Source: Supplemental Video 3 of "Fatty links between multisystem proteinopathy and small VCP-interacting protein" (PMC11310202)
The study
VCP is an ATPase mutated in multisystem proteinopathy, and many co-factors direct its roles in the cell. One is the small protein SVIP. The authors express tagged VCP and SVIP in cultured cells and test whether fatty acids attached to the N-terminus of SVIP affect where the two proteins go and what they do to the cell.

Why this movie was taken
It shows the unmutated pair. Live human HEK293T cells were transfected with wild-type VCP-GFP (green) and wild-type SVIP-mCherry (red); this is the merged view, so overlap looks yellow. Videos 1 and 2 are the separate green and red channels. Per the methods, live cells were imaged on a Nikon AXR confocal at 60×, 37 °C and 5% CO2, the day after transfection. The methods also mention a LysoTracker dye, but this caption does not list it. Single panel, 61 frames; frame interval not stated, no clock shown. Scale bar 10 µm.

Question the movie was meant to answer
Where are VCP and SVIP in living cells that express both, how far do their signals overlap, and does this change over time?

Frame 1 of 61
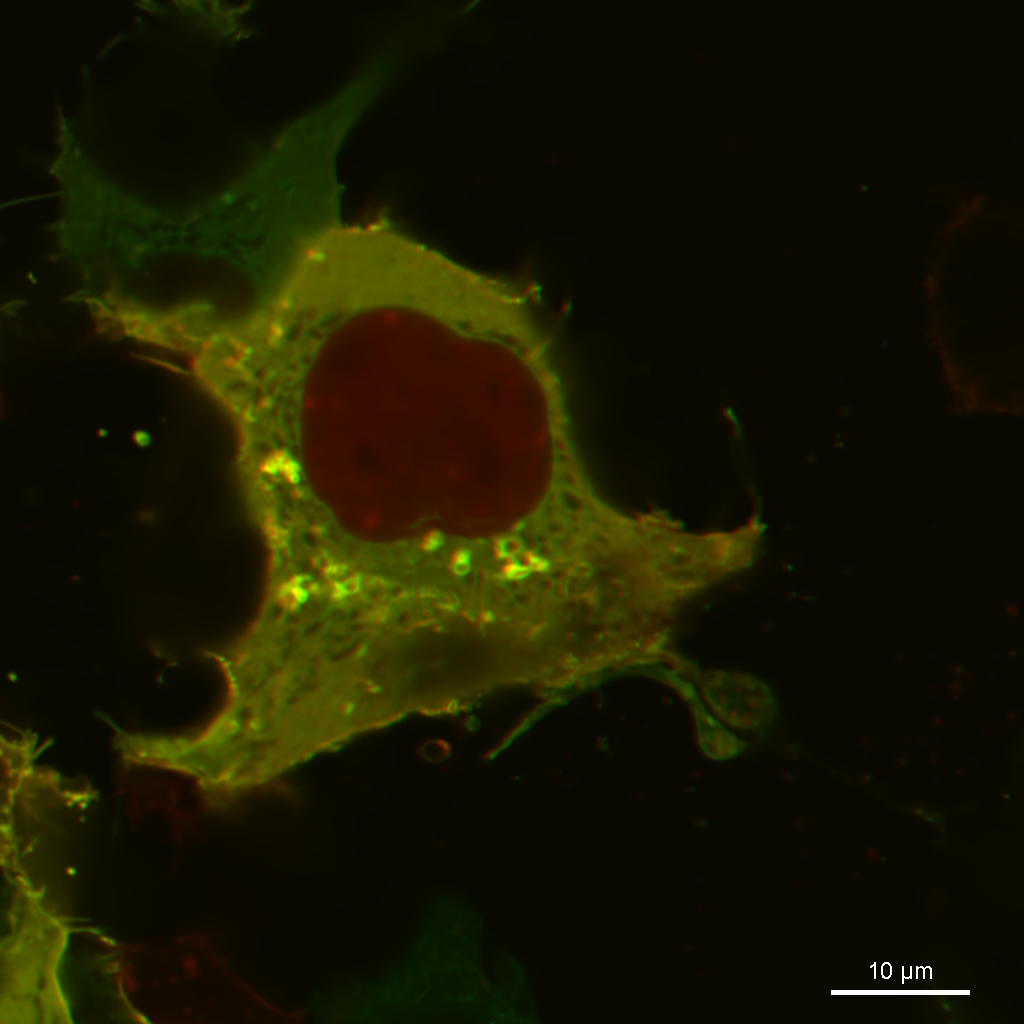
VCP is a hexameric AAA+ ATPase that extracts and unfolds ubiquitinated proteins, and co-factors such as SVIP decide where it works. SVIP binds VCP through a short motif, and N-terminal fatty acylation anchors it to membranes; in HeLa cells, overexpressed SVIP moves VCP to the plasma membrane and to juxtanuclear lamp1-positive vacuoles, and needs both features to do so (PMC3164199). This unmutated pair is the reference for asking whether lipid-anchored SVIP brings VCP to membranes.

The central cell makes both proteins and is spread and attached. VCP and SVIP share the cytoplasm, leaving small gaps that are probably mitochondria or other organelles. Both concentrate on clustered perinuclear vesicles, several of them hollow rings, so the proteins sit at the limiting membrane rather than filling the lumen. These are probably late endosomes or lysosomes, though no organelle marker is identified here. A dimmer neighbour, with about half as much SVIP per VCP, looks more diffuse but already has a few SVIP puncta, so it is only a weak comparison. SVIP is slightly enriched over VCP at the cell edge, consistent with membrane anchoring; a fixed offset of about 0.3 µm between channels exaggerates the differences at edges and rings.

The nucleus holds SVIP-mCherry at about 70% of its nearby cytoplasmic level but VCP-GFP at only about 7%. Probably the small fusion, or freed mCherry, diffuses through nuclear pores, while cytoplasmic VCP hexamers are too large. One frame shows overlap, not binding or movement.

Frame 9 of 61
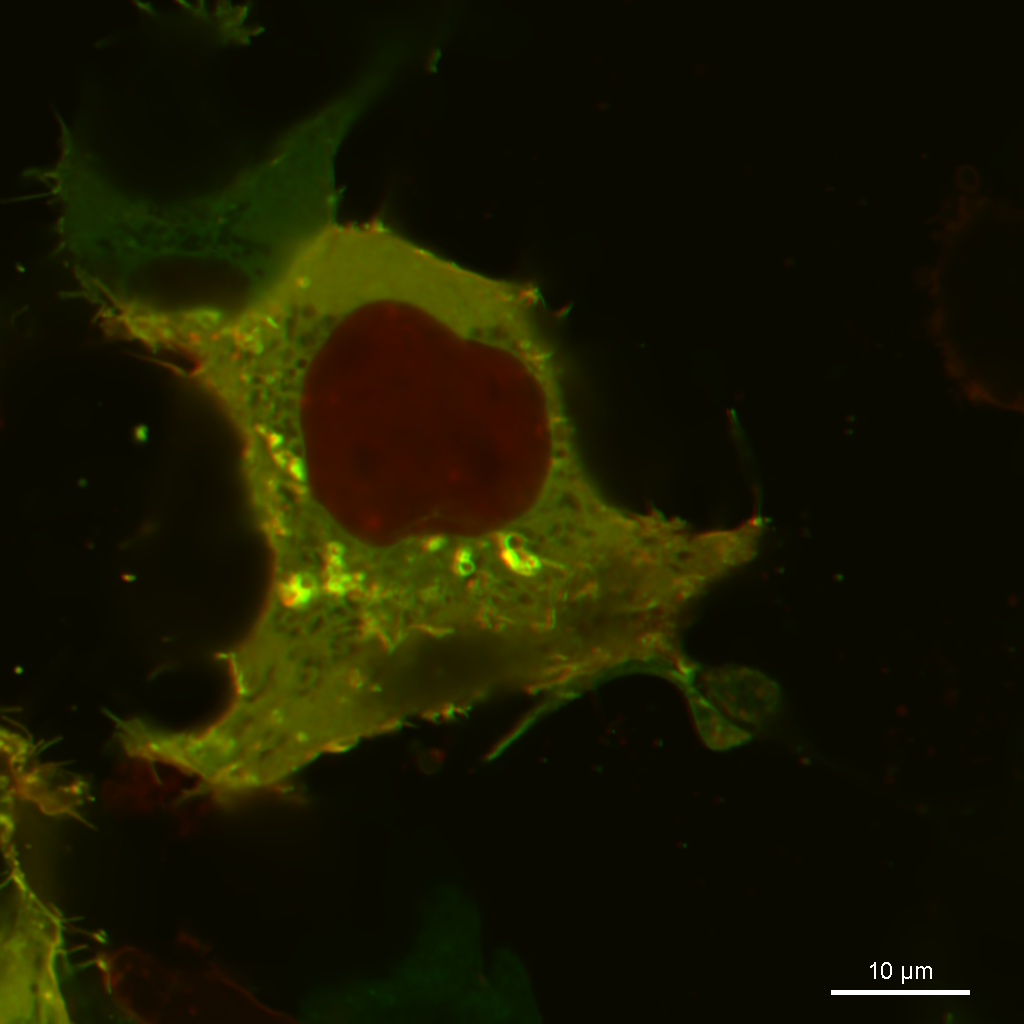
VCP and SVIP stay together on membranes that keep changing shape, so their shared signal behaves like a coat on mobile organelles rather than fixed aggregates. The compact cluster beside the nucleus loosens by frame 4 into a chain along the nuclear flank. Below the nucleus, several small rings draw into a tighter, elongated group with a dark lumen. Near the cell's concave edge, a ring with a dark lumen stands clear by about frame 5, then is hidden in a compact mass at frame 9. Motors pulling on microtubules, with vesicles tethering to one another, probably cause this; fusion is possible, but vesicles moving through the focal plane could look the same.

Thin, short tubules carrying both proteins lie in the cytoplasm below the nucleus from the start, bend and slide between frames, and form a loose mesh by frame 9. They may be tubular endosomes or lysosomes; in fly muscle, SVIP brings VCP to tubular lysosomes and both keep them intact (PMC7820495). Fine differences between the channels on moving membranes remain unreliable.

A thin VCP-positive line just inside the indented lower nuclear margin probably marks a fold of the nuclear envelope holding a sliver of cytoplasm. Otherwise the cytosolic pool, VCP's exclusion from the nucleus and the cell's attachment hold steady, so organelles rearrange without an obvious shift of either protein between compartments.

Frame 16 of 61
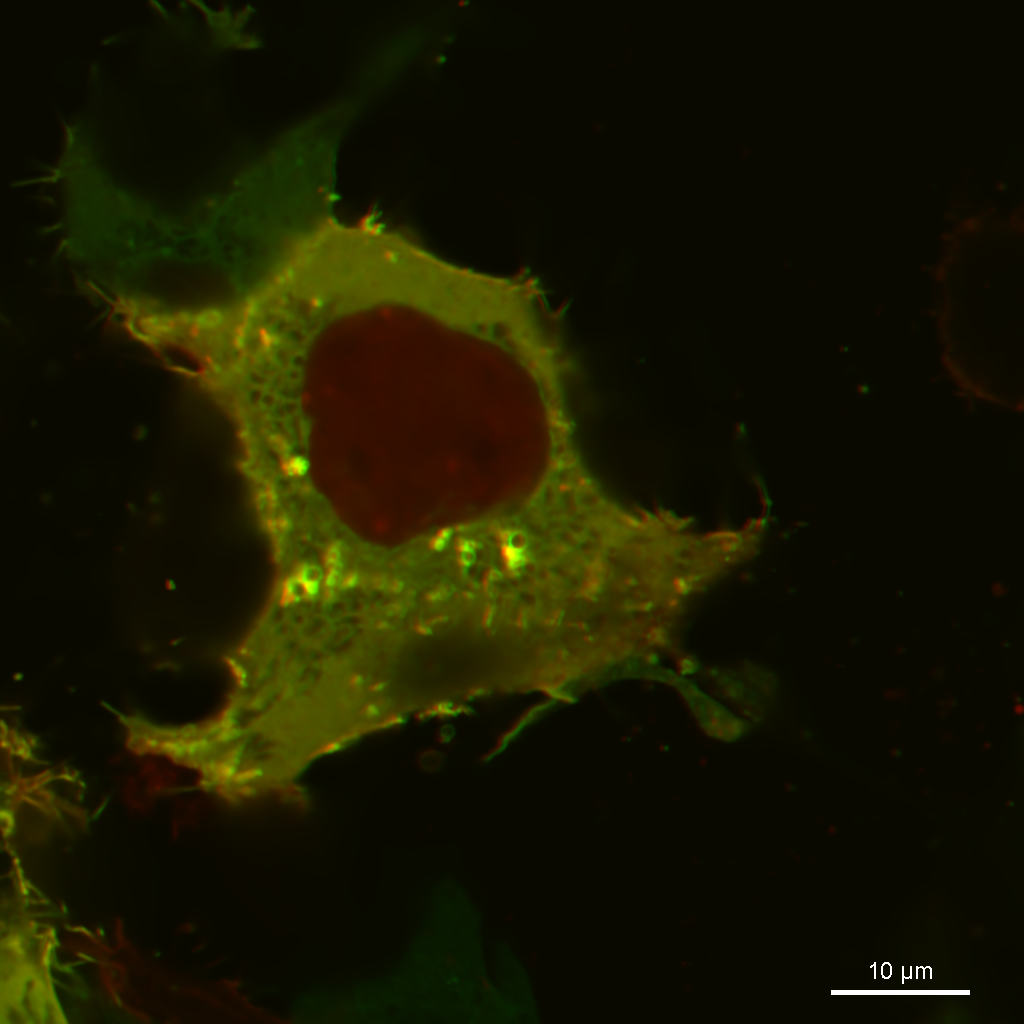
VCP and SVIP stay together on the perinuclear organelles while these regroup, which supports a shared membrane coat over fixed aggregates. The chain along the nuclear flank thins from about frame 13 and is reduced to one main bright body by frame 15; its members probably moved off, packed together or left the focal plane. In the cluster nearest the cell's concave edge, a compact mass opens into distinct rings with dark lumens by frames 15 and 16. The elongated group below the nucleus becomes a round ring beside a bright patch. These changes favour tethering and sliding of separate vesicles, though they do not exclude fusion.

The tubules in the lower cytoplasm, a loose mesh at frame 9, become short, separate rods and dots. They may be breaking up or tilting out of the plane, so a stable tubular network now looks less likely.

The nuclear outline smooths, probably through cytoskeletal pull or a slight focus change, yet VCP remains excluded. Recruitment to membranes shows no clear net change.

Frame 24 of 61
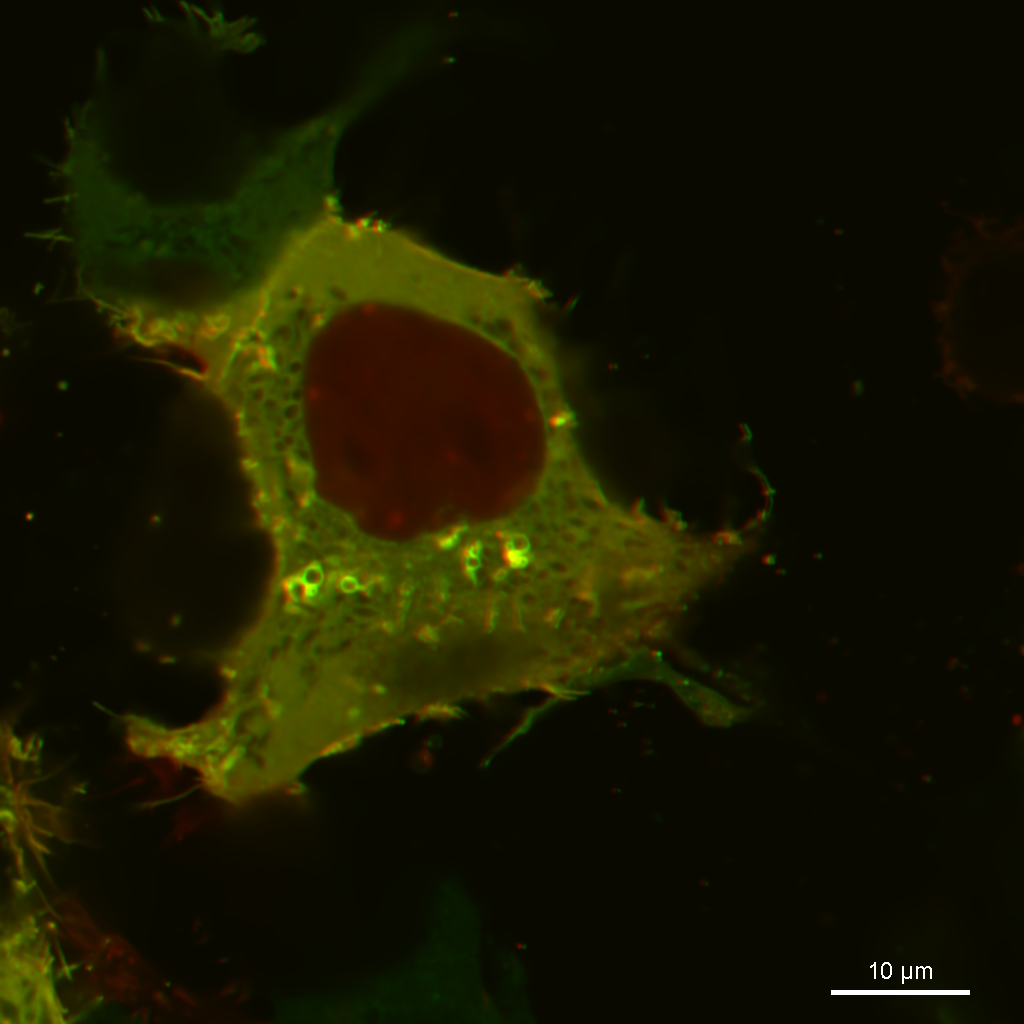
VCP and SVIP stay on the limiting membranes of separate vesicles, and the coat is now easier to read as such. In the cluster nearest the concave edge, the two touching rings that opened by frame 16 stay a constant 1.3 µm apart, centre to centre, and their dark lumens sharpen. By frames 22–24 a distinct smaller ring stands beside them where there had been only a loose patch. It probably moved in, swelled or came into focus; budding from the cluster is not seen. These rings are roughly 1–2 µm across, large for ordinary lysosomes, so they may be enlarged endolysosomes, perhaps favoured by overexpression. The groups under the nucleus barely move, which suggests tethering.

The bright body on the nuclear flank dims from about frame 20 and is nearly gone by frame 24, while another persists on the opposite flank from frame 18. Separate organelles probably leave and enter the focal plane, so neither shows coat loss or fresh recruitment.

The lower nuclear margin becomes notched by frame 23, so the earlier smoothing did not last. VCP remains excluded from the nucleus, and the cytosolic pool shows no clear net shift.

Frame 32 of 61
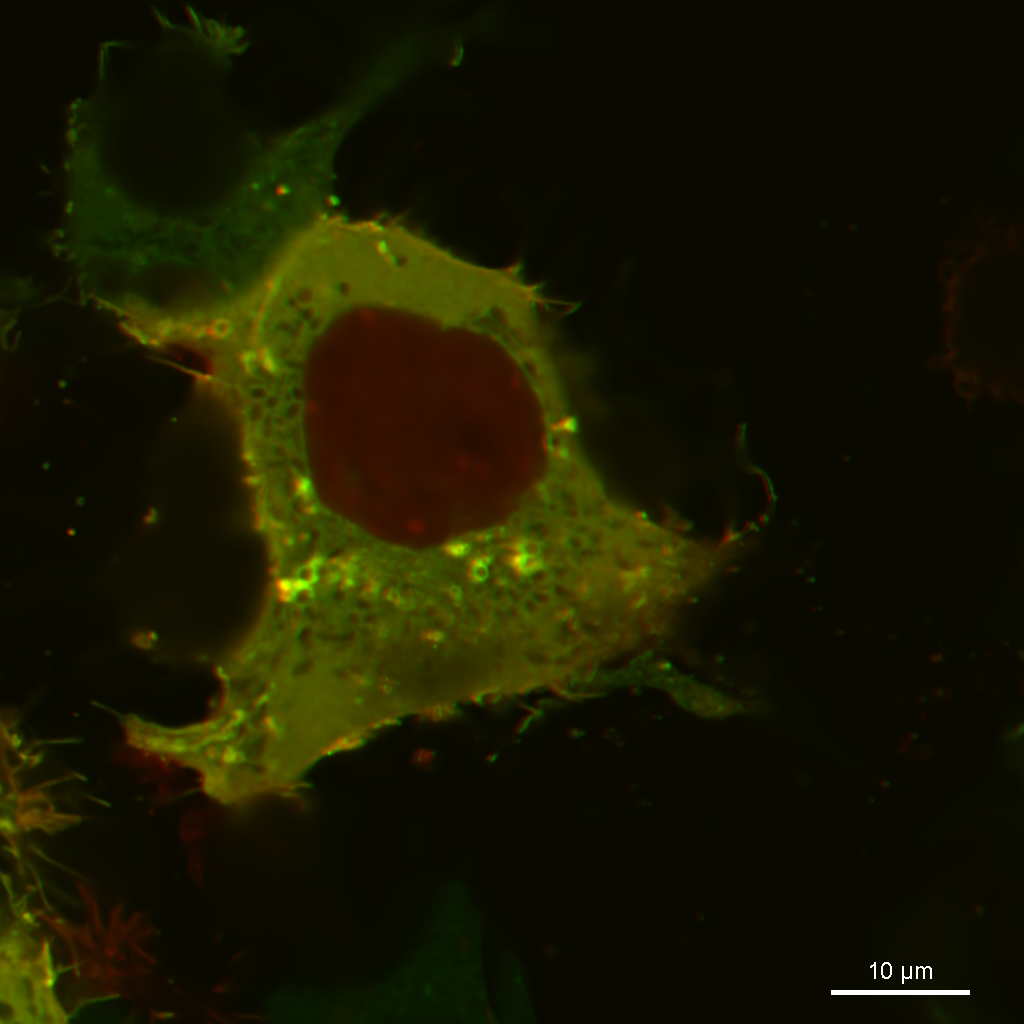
VCP and SVIP stay together on perinuclear membranes while the vesicles keep reshuffling around a stable pair. Near the concave edge, the two touching vesicles keep separate dark lumens in every frame, while a compact, bright mass builds beside them against the edge by frames 31–32. Packing or vesicles arriving in focus could explain the mass; neither fusion nor lumen collapse is seen. The small separate ring fades at frame 26, shows again at 27, is lost at 28–29, returns clearly at frame 30 and is gone by 32. Such on-off behaviour suits an organelle bobbing through the focal plane better than repeated loss and regain of its coat. The groups under the nucleus hold their places, though the ring in the outer one fills in, again favouring tethered organelles.

A bright body on the near nuclear flank brightens again from about frame 27, supporting movement through the focal plane over lasting coat loss. The short rods in the lower cytoplasm give way to dots and small rings, so a stable tubular network remains unlikely.

The lower nuclear margin rounds again while a shallow dent forms at the upper margin, probably from cytoskeletal or organelle pressure. VCP stays excluded, with no clear net recruitment. The dim neighbour's puncta stand out more here, further weakening its use as a diffuse comparison.

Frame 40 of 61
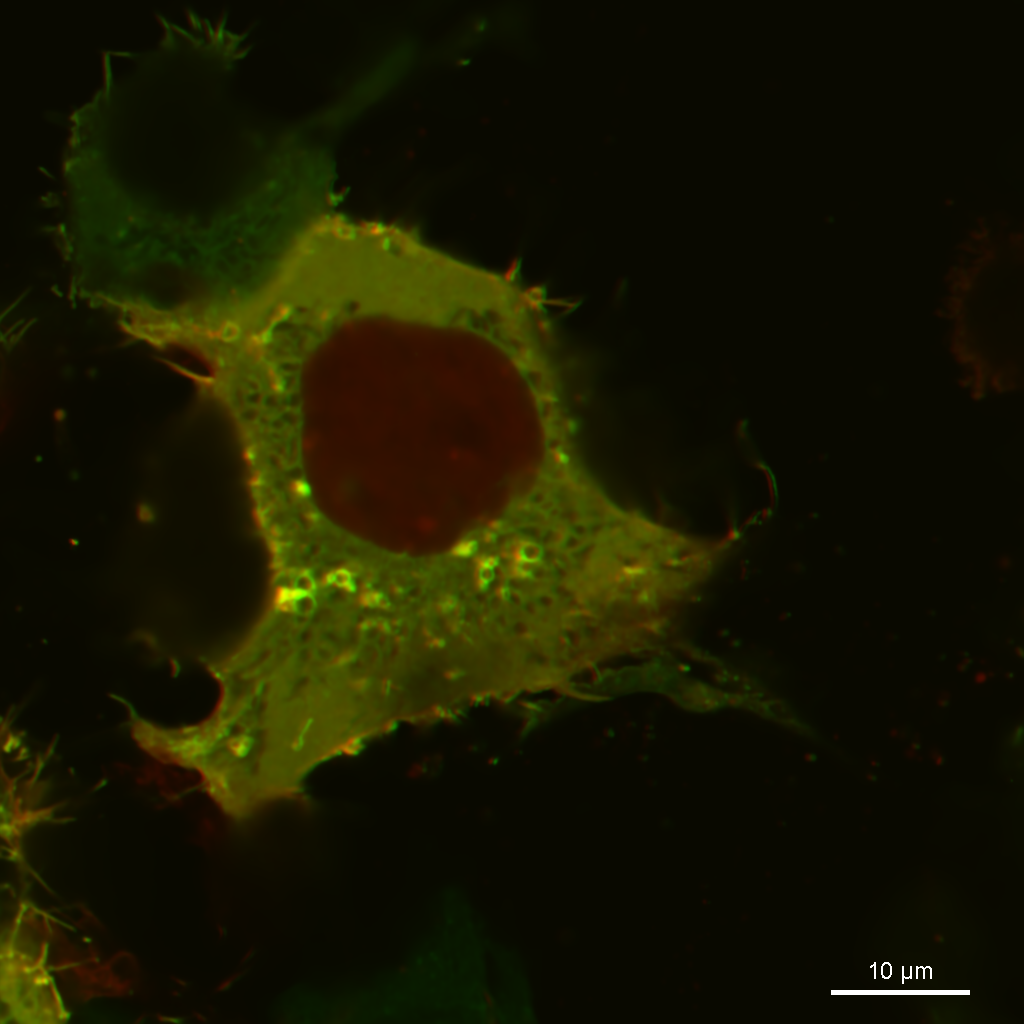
VCP and SVIP keep outlining the same pair of touching vesicles near the concave edge. The vesicle nearer the nucleus shows its dark lumen throughout, and the rim of the other becomes complete by about frame 37, just clear of the bright mass at the edge. Because both can be followed continuously since they opened, with their centres about 1.3–1.5 µm apart, their coats and lumens have stayed separate, which favours tethering without fusion. The mass beside them is a neighbour, not their fusion product. A third, smaller ring forms or comes into focus on the nuclear side by frames 39–40. The outer group under the nucleus also reopens into a ring, while its neighbours hold their places.

Tubules return for a few frames: strands several micrometres long, carrying both proteins and clearer for SVIP, run from beside the pair toward the lower cytoplasm at frames 33–36, and a chain of beads and tubules stretches beneath the nucleus at frames 34–39. They probably follow microtubules. A short rod appears in the lower cytoplasm at frames 39–40, but no lasting network forms.

The bright body on the far nuclear flank shrinks away from about frame 36, whereas the one on the near flank persists, so organelles differ in mobility or in how long they stay in the focal plane.

The upper nuclear dent smooths out. VCP stays excluded from the nucleus and the shared cytosolic pool persists, with no clear net recruitment.

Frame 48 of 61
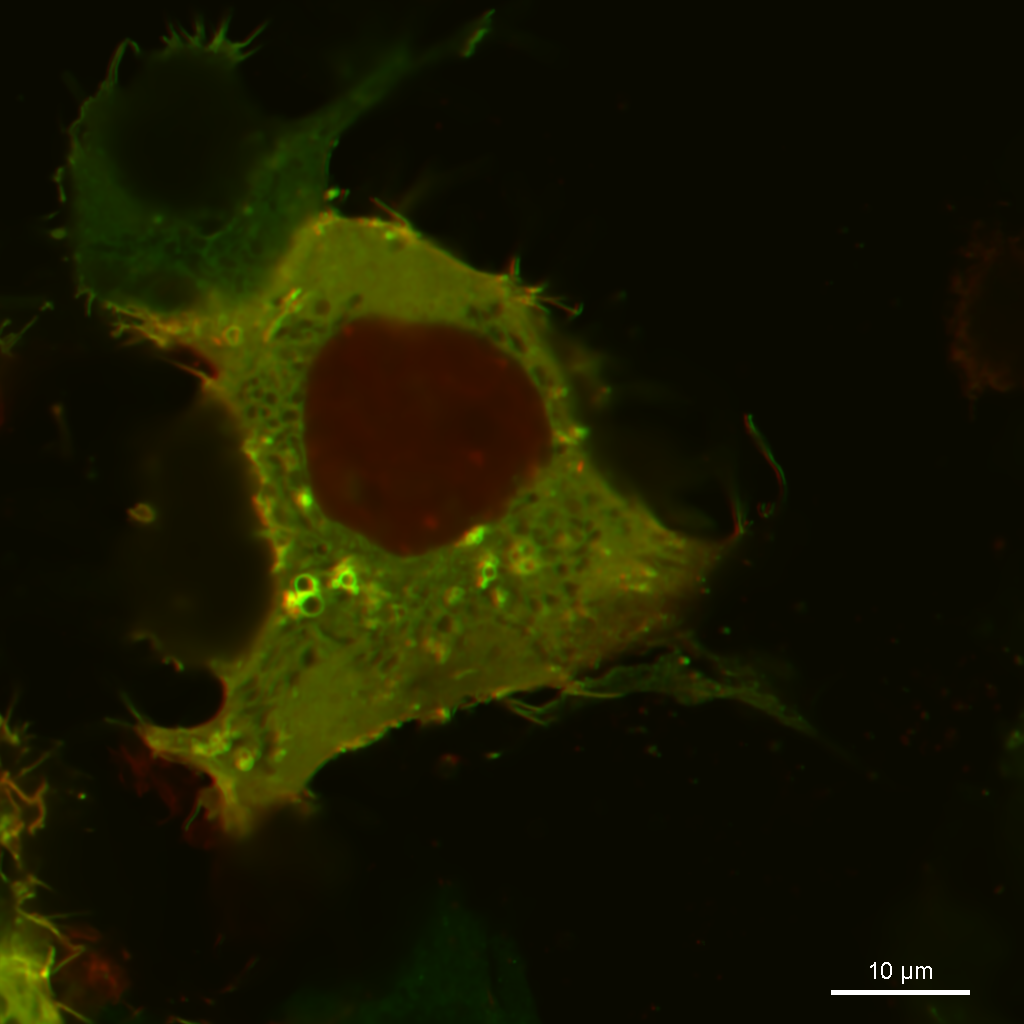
VCP and SVIP stay on the limiting membranes of the two touching vesicles near the concave edge, which keep separate dark lumens right through to frame 48. From about frame 43 their rims look sharper and they sit slightly clear of the bright body beside the edge. The vesicle farther from the nucleus holds a diameter of about 1.6 µm, rim to rim, while its lumen signal falls and its rim stays equally bright, as expected when a hollow organelle comes into better focus. Lasting contact without merging strengthens the case for tethering over fusion. Because the lumens are darker than the cytosol, neither protein appears to accumulate inside. The third, smaller ring on the nuclear side also persists.

The outer group under the nucleus behaves differently: its single bright ring gives way from about frame 43 to a dimmer patch of small, ring-like profiles. It probably tilted, moved out of focus or yielded to neighbouring vesicles; fragmentation or coat loss is not shown, since nearby groups keep their signal. Small puncta gather on the far nuclear flank by frames 47–48. The rod in the lower cytoplasm is lost by frame 43 but other short rods appear elsewhere, so individual tubules remain short-lived in this plane.

VCP stays excluded from the nucleus, and the cytosolic pool shows no clear net shift onto membranes.

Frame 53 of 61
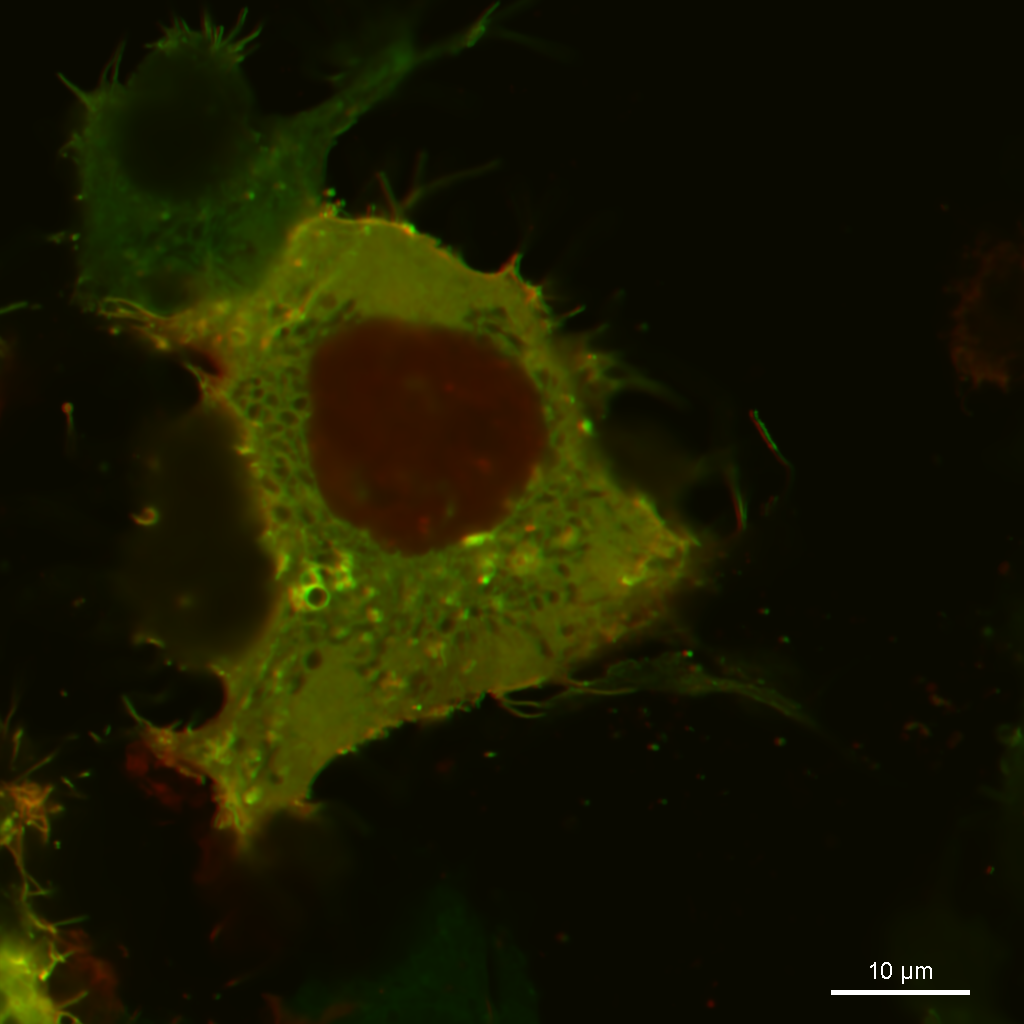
VCP and SVIP stay together on vesicle membranes, but the touching pair near the concave edge now looks uneven. Both rims are clear through frame 51. The vesicle nearer the nucleus then dims, leaving only a faint outline by frame 53, while its partner keeps a sharp rim, a dark lumen and its diameter of about 1.6 µm. The partner does not enlarge, so fusion is not supported. The first vesicle more likely tilted or slipped out of the optical section, although loss of its coat cannot be excluded.

The body on the near nuclear flank disappears by about frame 51, so its earlier persistence did not last, whereas the patch pressed against the lower nuclear margin remains. Dark, rounded and elongated organelles, probably including mitochondria, become easier to see in the cytosol. The nuclear profile shrinks slightly and fine protrusions sharpen, so a focal shift probably contributes. At the cell's pointed corner, a brighter rim and puncta appear by frames 52–53, perhaps from membrane folding or ruffling.

VCP stays largely excluded from the nucleus, but a small VCP-positive speck appears within its outline by frames 52–53. It is probably a cytoplasm-filled infolding of the nuclear envelope rather than import. There is no clear net recruitment to membranes.

